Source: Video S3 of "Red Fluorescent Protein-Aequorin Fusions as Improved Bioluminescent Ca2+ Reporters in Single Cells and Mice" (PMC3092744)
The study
The authors fuse the calcium-sensitive photoprotein aequorin to orange and red fluorescent proteins and test the fusions as light-emitting calcium reporters in cultured cells and in mice. Aequorin, charged with its cofactor coelenterazine, emits light when it binds calcium, with no excitation light; each molecule does so once.

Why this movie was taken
It is part of the tests of the probe at different tissue depths. Purified, reconstituted tdTomato-aequorin (tdTA; 4 µg per the label) is injected into the peritoneal cavity (IP) of an anaesthetised mouse; no cells are injected. Needles were placed and imaging started before the injection. Single panel: a gray reflection image of the mouse overlaid with bioluminescence in red pseudocolor, recorded by an EM-CCD camera in photon-counting style in a dark box. The label says 635/55 channel; the paper's text lists a 640/50 nm filter. The printed clock runs 00:00 to 01:25, apparently min:s, about 1 s per frame. No scale bar is given.

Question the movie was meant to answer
Is light from the injected probe detectable through the body wall in this red channel, and if so where and when?

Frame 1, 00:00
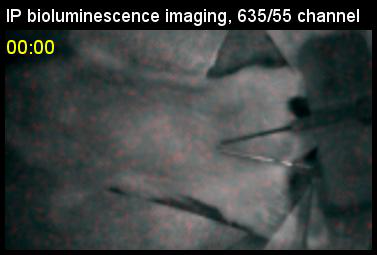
The system is a purified protein about to meet the calcium-rich fluid inside a living mouse. The peritoneal cavity lies beneath skin, muscle and a thin mesothelial lining, and its fluid bathes the gut and other organs. Extracellular fluid like this normally holds about a millimolar free calcium, far more than aequorin needs. When calcium fills aequorin's EF-hands, the protein oxidises its bound coelenterazine and passes much of the energy to the fused tdTomato, which emits orange-red light. Haemoglobin absorbs strongly below about 600 nm, so the red tail of that emission should best escape through blood-filled tissue. With no cells injected, any flash would mainly report probe mixing with extracellular calcium rather than signalling inside cells. Because each molecule fires once, the flash should rise on delivery and fade as charged probe is used up.

At this moment the probe has probably not yet entered the cavity. The needle already reaches the abdomen, but no glow gathers around its tip. Sparse single counts are scattered over the body and also over the dark hardware beside it, as expected from detector noise or stray light, so this frame gives the baseline against which emission can be judged.

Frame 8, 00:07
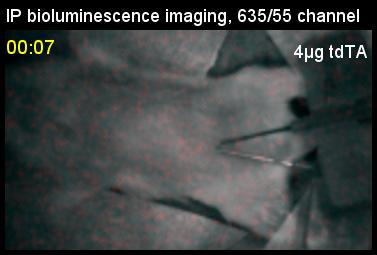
The tdTA has probably not yet met peritoneal calcium in any detectable amount. The dose label came on at 00:06, apparently marking the start of injection, yet a second later the abdomen around the needle tip is no brighter than baseline. Single counts stay scattered over body and hardware alike, and the odd stronger count does not persist or spread.

Aequorin's own chemistry is unlikely to explain the lack of light: in other work, it reaches peak emission within milliseconds to tens of milliseconds of meeting saturating calcium, far quicker than one frame here. More likely the protein is still in the syringe or needle, or too little has left the tip for its red light to get through the body wall above the noise. The steady count level before the label also suggests that the mouse's tissues add no obvious glow of their own in this channel.

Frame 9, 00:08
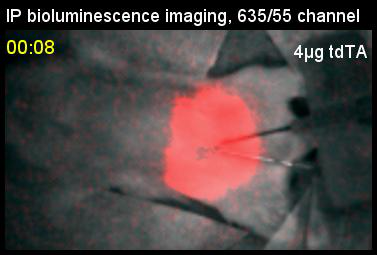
The tdTA has now met calcium, and enough of its red light escapes through the body wall to stand far above baseline. Within one frame, a broad continuous glow replaces the scattered counts across the abdomen around the needle tip, while the rest of the body stays sparse. This abrupt onset, about two seconds after the dose label, fits the earlier idea that delivery rather than aequorin chemistry caused the delay.

The injected jet is probably mixing with millimolar calcium in the peritoneal fluid, so many charged molecules fire almost together. The glow need not outline the probe: tissue scatters red light sideways, and the display is saturated over almost the whole patch. Some protein could also have fired along the needle track or under the skin, which this view cannot separate from the cavity. The small darker spot just beyond the tip still gives at least two-thirds of the displayed light around it, so it is a dimmer place rather than a calcium-free gap. Fewer molecules may be firing there, or the counting may be overloaded; this frame cannot tell.

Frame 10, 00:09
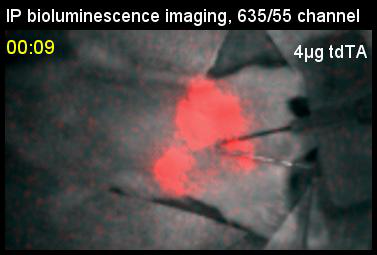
Much of the first burst of tdTA has probably fired and gone dark, while charged protein still reaches calcium in several places. In one second the continuous glow pulls apart into three lobes: a large one to one side of the needle tip, a smaller one beyond the tip on the other side, and a small one beside the shaft. The area around the tip falls to scattered counts. In other work, related aequorin fusions in saturating calcium decay with a half-time of about 0.7 to 1.2 seconds (PMC7660078), so lobes still this bright suggest fresh delivery or mixing.

The two larger lobes also reach slightly past the earlier border, so fluid is probably carrying charged probe outward, perhaps along spaces between gut loops. Uneven tissue depth or some leakage under the skin could shape them too. The lobe beside the shaft is cut off partly by the hardware: emission is about a fifth to a third dimmer along the needle and along the bright rod that meets it at the skin, as if both block light from below. Its separate outline therefore does not prove a separate pocket.

Most of the dim spot seen at 00:08 lies inside the area that is now dark, so it was probably the first place to run low.

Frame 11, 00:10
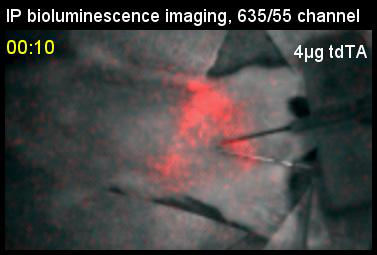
The probe is now firing faster than fresh charged tdTA reaches calcium, so the burst is running down. Within a second the large patch beside the needle tip shrinks to a core at its far side and turns grainy toward the tip, while the smaller patch beyond the tip breaks into loose counts. Neither patch advances clearly, so the injected bolus has probably been mostly delivered, and little charged protein is being carried outward. Aequorin's half-time of about a second in saturating calcium could explain much of this fade, but the saturated display prevents a rate measurement.

The decay is uneven: the small patch beside the shaft dims much less than the one beyond the tip. All molecules share the same chemistry, so local supply probably differs. Fluid held along the needle track may mix slowly with calcium, or receive a little more probe by backflow. A shallower source would look brighter, but depth alone would not slow its decay.

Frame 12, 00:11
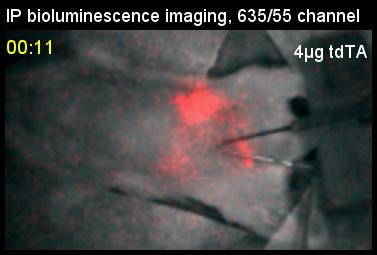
Charged tdTA is still reaching calcium in one part of the abdomen while emission runs down elsewhere. The large patch becomes a compact, solid core and its border moves away from the needle's entry side, over tissue that gave only scattered counts a second ago. Its trailing side falls to loose counts. Spent aequorin cannot fire again, so this newly lit area needs molecules that had not yet fired. This corrects my 00:10 reading that little charged protein was still being carried outward.

The last of the injection, or fluid pushed along between organs, probably brings fresh probe to that edge as the protein behind it runs out. A breath or gut movement could also stir a pocket of unmixed probe, or bring one closer to the body wall.

The patch beyond the tip keeps fading, as expected without resupply. The shaft patch narrows but keeps bright spots, which still fits slow mixing or a trickle of backflow there.

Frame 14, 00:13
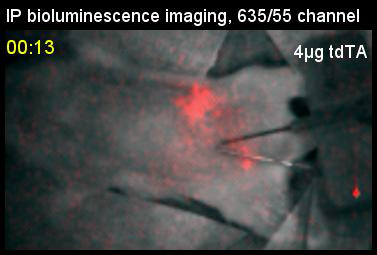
Charged tdTA now seems to be running out through most of the injected region, with little sign of resupply. The main patch no longer advances over new tissue. It shrinks in place over two seconds, from a solid core to a smaller, ragged one. The push of fresh probe inferred at 00:11 was therefore probably brief, perhaps the end of the injection.

The patch beyond the tip has already lost its shape by 00:12, leaving weak, scattered counts, as expected where spent aequorin is not replaced. The main core's persistence five seconds after onset may mean slow mixing with calcium, or simply a much larger starting burst: because the display saturates, a very bright source could decay for seconds before its centre looks dimmer.

Beside the shaft, emission contracts to two small spots, one still bright, which fits a little probe trapped or leaking along the track. The isolated flash over the hardware is probably a detector hit, not escaped probe.

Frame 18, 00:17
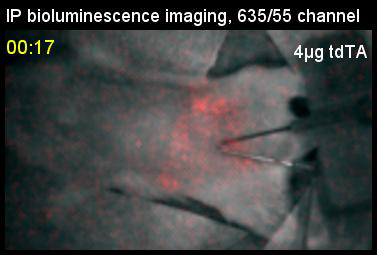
Charged tdTA is still reaching calcium in bursts, so the run-down is not smooth. The main core dims at 00:14, regains a broad, solid shape at 00:15, stays compact at 00:16, then falls to two weak spots by 00:17. This corrects my 00:13 reading that there was little resupply: a spent pool can only fade, so the recovery probably needed unfired molecules. With a half-time near a second, probe that had all met calcium at 00:08 would be several hundredfold dimmer by now, which also favours late mixing.

Small foci light up beside the shaft at 00:15 and just beyond the tip at 00:16, suggesting that probe was still leaving the needle or lingering around it. Breathing or gut movement could instead stir held-back pockets, or bring them nearer the body wall. By 00:17 these foci have weakened too, and a faint cluster glows toward the opposite flank, perhaps a little charged probe carried there.

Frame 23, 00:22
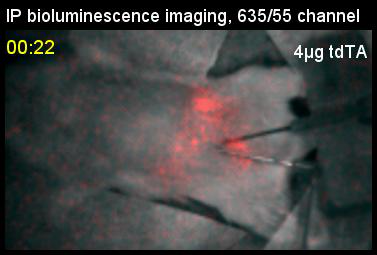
Charged tdTA is now entering calcium a little faster than it is used up, so emission climbs slowly from its low at 00:17 instead of dying out. Light summed over the abdomen is about a third higher by 00:22. The main core is solid again at 00:18, so its collapse at 00:17 was a brief dip. It then varies in size but stays in the same place through 00:22. With a half-time near a second, a pool already in saturating calcium would dim about thirtyfold over these five seconds, so unfired molecules must still be feeding the reaction.

The fixed location suggests a pocket, perhaps between organs, where probe mixes slowly with peritoneal fluid; any chelator in the injection buffer could also delay firing. Beside the shaft, emission weakens at 00:19 but by 00:22 is about twice its 00:17 level, consistent with leakage or stirring there that is growing.

Loose counts persist between the core and tip. The cluster toward the opposite flank fades and reappears, so it gives only weak evidence of spreading probe.

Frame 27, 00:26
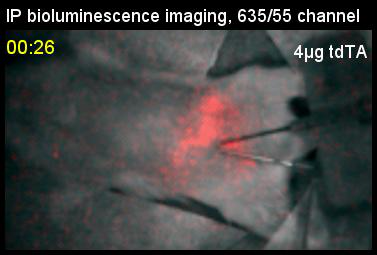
A fresh share of charged tdTA is now meeting calcium, so emission surges on top of the slow climb that began after 00:17. Light summed over the abdomen dips slightly to 00:24, then grows by about a quarter by 00:26. The main core flattens at 00:23 and loosens at 00:24. A grainy patch then lights between the core and the needle tip at 00:25, and by 00:26 a solid band runs from the core past the tip, with a fainter tail toward the opposite flank. Much of this area had given only loose counts. Spent aequorin cannot recharge within seconds, so unfired protein must have arrived or been uncovered there.

The band first builds next to the core and is solid near the tip only a second later. That order weakly favours a stored pocket stirred by breathing or gut movement. A second push on the syringe remains possible, since one-second frames could miss its path. Emission beside the shaft stays strong through 00:25, then narrows as the band fills, so the two sites are probably supplied differently.

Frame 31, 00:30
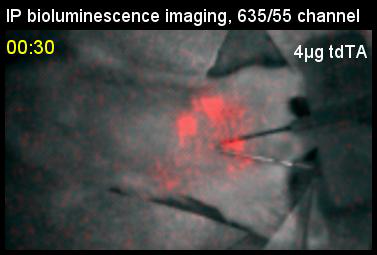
The charged tdTA is now meeting calcium in separate pockets, each with its own timing. The band past the needle tip turns grainy by 00:27. A half-time near a second could do this if the surge had fired most of the probe there. The main core also weakens, but is compact again at 00:28, stretches toward the tip at 00:29 and stays solid at 00:30, so unfired molecules are still reaching it.

At 00:30 a second compact focus lights beyond the core, where a second earlier there were only loose counts. Fluid probably carried charged probe there or exposed a pocket to calcium, and its tight outline suggests a source near the body surface.

Emission beside the shaft broadens at 00:27 and stays bright, supporting a separate supply there. Counts toward the opposite flank swell at 00:28 and persist, so the spread I called weakly supported at 00:22 now looks more likely.

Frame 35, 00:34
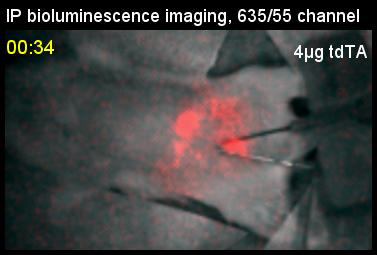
The second pocket has become the most solid site where charged tdTA meets calcium, while the original core loses its dense centre but keeps most of its light. The core stays solid through 00:32, then turns grainy at 00:33 and remains so at 00:34. Its summed light falls only about 15 percent, so unfired probe is still reaching calcium there, more diffusely. The second focus splits at 00:31 and nearly breaks up at 00:32, but is solid again at 00:33. By 00:34 it is larger, with a tail toward the opposite flank. Its recovery needs unfired protein, or a pocket moving nearer the body wall.

Both sites were lit together at 00:30 and 00:31, so this is not simply one pocket shifting position. Fluid may be carrying probe from the old core to the new one, but no moving front connects them. The tail makes outward spread more likely.

Beside the shaft, emission stays solid and brightens gradually while both pockets fluctuate, so a steadier local supply, such as slow leakage, is probable. My 00:30 inference of a shallow source from the tight outline was too strong, because a saturated display could also sharpen the edge.

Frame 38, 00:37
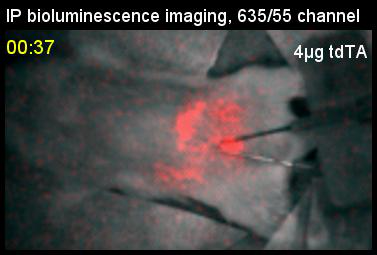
More charged tdTA is now firing than at any moment since the opening burst, and a third site joins in toward the opposite flank. Light summed over the abdomen reaches a second broad maximum at 00:35 to 00:37, about twice its 00:17 low. With a half-time near a second, such a rise half a minute after onset needs a large, continuing supply of unfired protein, either from the needle or from fluid that had not mixed. The faint, loose counts toward the flank thicken into a patch at 00:35 that persists and becomes a ragged band by 00:37.

The tail I read at 00:34 as outward spread from the second pocket is weaker evidence than I suggested: it is gone by 00:35, leaving only sparse counts between that pocket and the new patch. By 00:37 the band is brightest on its side nearer the needle, so probe may instead come from around the tip, though no front shows the route.

The second pocket broadens at 00:35, then narrows to a crescent, perhaps because probe on its needle-facing side is spent or fluid is confined along an organ's edge. The old core stays grainy, and the shaft source stays solid, still consistent with a steadier supply.

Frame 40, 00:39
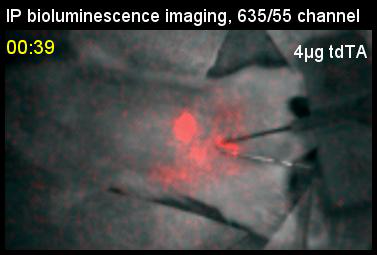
Charged tdTA is now meeting calcium just beyond the needle tip, while the original core runs down. Two foci appear there at 00:38 where there were mostly loose counts. By 00:39 the farther one is a broader patch, joined by diffuse light to the flank and to the second pocket. Its persistence favours unfired probe released from the tip or stirred from nearby fluid, and makes a tip-side source for the flank more plausible, though still no front travels between them.

The second pocket contracts to an oval at 00:38 and a rounder, solid focus at 00:39, so my idea that an organ's edge shaped the crescent is weakened. Mixing is probably still supplying its centre while its margins are spent. The old core fades to faint counts, and the flank band loses its sharp needle-facing part and becomes diffuse.

Beside the shaft, emission turns grainy, then narrows toward the tip, so the supply there is less steady than I suggested.

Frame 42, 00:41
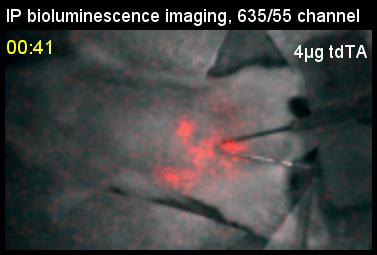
The second pocket is now using up charged tdTA faster than mixing resupplies it, while fresh protein fires beside the needle and toward the opposite flank. The pocket stays solid at 00:40 but shrinks to a small spot by 00:41, so the supply I inferred for its centre at 00:39 is running low. Because the display saturates, this may be a steady decay that only now shows as lost area.

The flank's diffuse light gathers into a brighter focus at 00:40 that is more compact by 00:41. Spent aequorin cannot recover, so unfired probe probably arrived or was stirred there, unless the pocket moved nearer the body wall. The patch beyond the tip persists and reaches back toward the needle, with a thin line of light toward the shrinking pocket. That fits connected fluid spaces, but shows no direction of flow.

Beside the shaft, emission grows solid again, consistent with intermittent leakage or stirring. The old core brightens slightly at 00:40, then fades.

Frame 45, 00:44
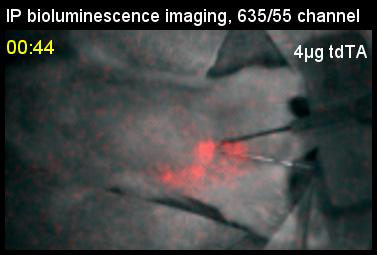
Charged tdTA is now meeting calcium mainly along a path from the needle tip toward the opposite flank, while the second pocket goes dark. The patch beyond the tip becomes a solid band at 00:42, and by 00:43 continuous light joins it to the flank. This is the clearest support so far for a connected fluid space, perhaps between organs, with unfired probe supplied from the tip side. Both ends were already lit, however, so direction stays unproven. By 00:44 the link has thinned to a small focus, while the tip patch is compact and solid, so supply probably continues there.

The second pocket drops from a bright spot to a trace within one second. A half-time near a second would not easily do this alone, so my steady-decay reading at 00:41 is weakened; the pocket may also have moved deeper.

The old core fades almost to baseline. Beside the shaft, emission turns grainy only at 00:44, consistent with intermittent supply.

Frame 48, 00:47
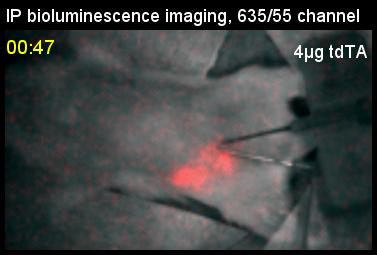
Charged tdTA is now firing most strongly in the flank-side pocket, after a brief lull. At 00:45 the patch beyond the needle tip shrinks and the flank light stays grainy. The flank then gathers into a broad patch at 00:46 and a solid one by 00:47, and spent aequorin cannot produce that rise. Unfired probe probably arrived or mixed with calcium there, unless the pocket moved nearer the body wall.

Both sites dim at 00:45 and only the flank recovers, which is weak support for flow from tip to flank. No front crosses, and the outermost flank focus fades, so probe is collecting rather than spreading outward. My 00:44 expectation of continued supply at the tip looks too strong, though grainy light persists there.

Beside the shaft, emission leaves its old site between the needle and the bright rod, and a patch builds near that rod's inner end by 00:47. Until about 00:42 a dim strip followed the bright rod, as if it blocked light from tissue beneath; the glow now crosses that line without a break. The gray view of the animal does not move at all, so it is probably one still picture. The rod, or the mouse under it, may therefore have shifted unseen, which makes a fixed leak less likely and weakens exact positions relative to the needle. The old core and second pocket remain near baseline, probably spent.

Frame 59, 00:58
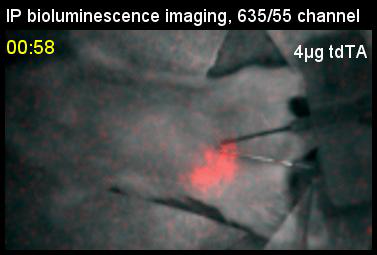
Charged tdTA is now firing in one larger pool beside the needle tip, after a brief dip. At 00:49 the flank-side pocket turns grainy while light near the bright line's inner end strengthens; the pocket is compact again at 00:51. Emission then broadens from the tip side at 00:52, and by 00:54 the two sites form one solid patch that persists through 00:58, with a looser margin reaching the tip.

Fifty seconds after onset, aequorin already in saturating calcium would be essentially spent, so unfired protein must still be entering the reaction. The tip-side growth favours supply near the needle, perhaps continued slow injection or residual outflow, although stirring of a poorly mixed pool remains possible. The patch's outer end now lies nearer the needle than at 00:47, so my idea that probe was collecting toward the flank is weakened. Merging may also reflect scattered light overlapping from two close sources.

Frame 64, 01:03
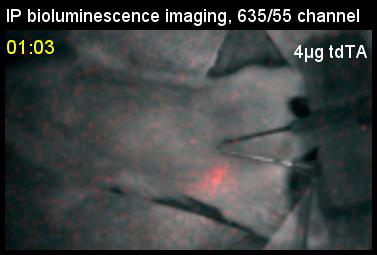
The single pool of charged tdTA beside the needle is now running down, interrupted by one brief resupply. The looser light at the tip disappears by 00:59 while the pool stays solid, and by 01:00 the pool has shrunk to a grainier patch, with about a third of the displayed light lost in a second. It firms up at 01:01, and at 01:02 a solid arm reaches back to the tip. Spent aequorin cannot recover, so unfired protein probably left the needle or was stirred into calcium there, which supports my tip-side supply.

By 01:03 only a streak and loose counts remain, with a little under half of the displayed light of a second before. Protein already in saturating calcium, with a half-time near a second, would fade about this much once supply stops, so no movement to greater depth is needed; saturation at 01:02 means the true fall was somewhat larger. An anaesthetised mouse often breathes about twice a second (PMC3605306), too quick for these frames to test breathing as the stirrer. With the earlier sites near baseline, reserves look low, but past dips have recovered.

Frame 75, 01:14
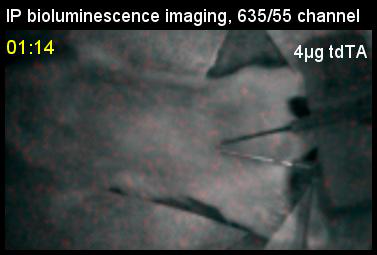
The charged tdTA fires one last visible pulse, and then the abdomen goes dark. The pool beside the needle, down to a streak at 01:03, is compact and solid again at 01:05, with over half as much light again as at 01:04, so the run-down I described there was not final. That recovery needs unfired protein, but no light links the pool to the tip, so local mixing is as plausible as fresh outflow.

Only faint grains remain by 01:07 and barely a trace by 01:08. The fade from 01:05 has a half-time of about one second, close to the 0.9 to 1.2 seconds of a related tdTomato-aequorin in saturating calcium (PMC7660078). The chemistry alone can therefore explain this last decline once resupply stops, unlike the drawn-out minute before it. A very faint excess may linger to about 01:11; counts then stay near baseline through 01:14, and the lone spot by the tip at 01:12 does not persist.

Calcium is unlikely to be exhausted, because 4 µg of probe is only tens of picomoles, too little to deplete millimolar calcium. Most delivered aequorin is probably spent, although a halted injection, or weak emission too deep to detect, would look the same.

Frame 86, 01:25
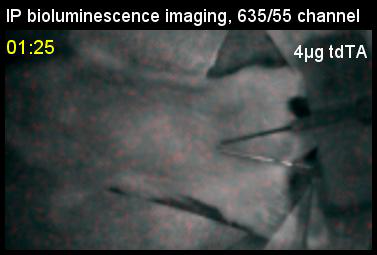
The abdomen stays dark, so little or no charged tdTA is now reaching calcium at a detectable rate. Counts remain scattered at about the pre-injection level through 01:24. The last frame, at 01:25, repeats the image from 00:00 under a new clock, so it says nothing about the mouse at that time. A lone spot near the needle tip at 01:18 and faint grains beside it at 01:20 do not last or grow, so they are no clear sign of resupply.

About 16 seconds without a pulse, against earlier dips of a few seconds, strengthens the view that most delivered probe is spent. It does not mean that peritoneal calcium fell: fired aequorin stays dark however much calcium surrounds it. Charged protein left in the needle, or firing too deep to see, remains possible.

Red light from the probe was therefore detectable through overlying tissue from 00:08 to about 01:07, in shifting abdominal patches around the needle. That minute-long, uneven course, with a second broad maximum near 00:37, probably reflects delivery and mixing more than aequorin's fast chemistry, and gives no evidence of calcium signalling inside cells. The view alone cannot prove that every patch lay within the peritoneal cavity.

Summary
Calcium triggers charged tdTA to oxidise its coelenterazine, and up to about half of the emission leaves through tdTomato at longer wavelengths (PMC4537489). Each molecule fires once, so the glow maps where unfired probe meets calcium, not all the probe present. The abdomen is dark until 00:07. At 00:08 broad light appears around the needle, then breaks into separate patches by 00:09–00:11 and falls to a low at 00:17. Emission then climbs to a second broad maximum at 00:35–00:37, about twice that low, with a surge at 00:26 and a second pocket lighting at 00:30. That pocket goes dark by 00:44, while emission shifts toward the opposite flank. The sites form one pool by 00:54, which gives a last pulse near 01:05 and is almost gone by 01:08. That last fade has a half-time near one second, as related fusions show in saturating calcium (PMC7660078), so the minute-long course before it probably reflects delivery and mixing. I called the needle's visible end its tip, but it may be only where it enters the skin. The gray view is a single still picture, so movement of the mouse or needle cannot be seen.

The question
Partly. Light in this channel clearly exceeds baseline: 00:00 and 00:07 show only scattered counts, whereas 00:08 shows broad emission, and patches continue until about 01:07 (00:11, 00:37 and 00:54 are good examples). All lie around the needle, shifting from one side toward the opposite flank. If the injection reached the cavity as labelled, this light crossed the body wall, but one view cannot exclude leakage under the skin. Saturation prevents measuring peak brightness, and this single channel cannot show an advantage over others. The 01:25 frame repeats the 00:00 image, so the ending rests on 01:08–01:24.

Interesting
1. Emission recovers repeatedly (00:15, 00:26, 01:05) and doubles between 00:17 and 00:37, which fired aequorin cannot do. Fresh delivery or stirring is likely; pockets moving nearer the surface could contribute. Confidence is high for non-uniform supply or movement, low for the cause. Logging syringe pressure and breathing during faster imaging would separate these.

2. Pockets light and go dark independently, then activity moves toward the flank (00:30–00:47). Organs may divide the fluid into poorly mixed spaces. Confidence is moderate for separate pockets, low for the anatomy. Imaging tdTomato fluorescence, which should persist after firing, would compare where probe is with where it fires; contrast CT could locate the spaces.

3. Light beside the shaft often changes independently of the pockets and shifts by 00:47. It could be probe leaking along the needle track, so not all signal need be peritoneal. The needle and the bright rod beside it seem to block light from below until about 00:42, which partly shapes this patch; later the glow crosses the bright rod's line unbroken, so the rod or the mouse may have moved unseen. Confidence is low. A live reflection image, deliberate subcutaneous injection, two-wavelength depth estimates and dissection afterwards could test this.

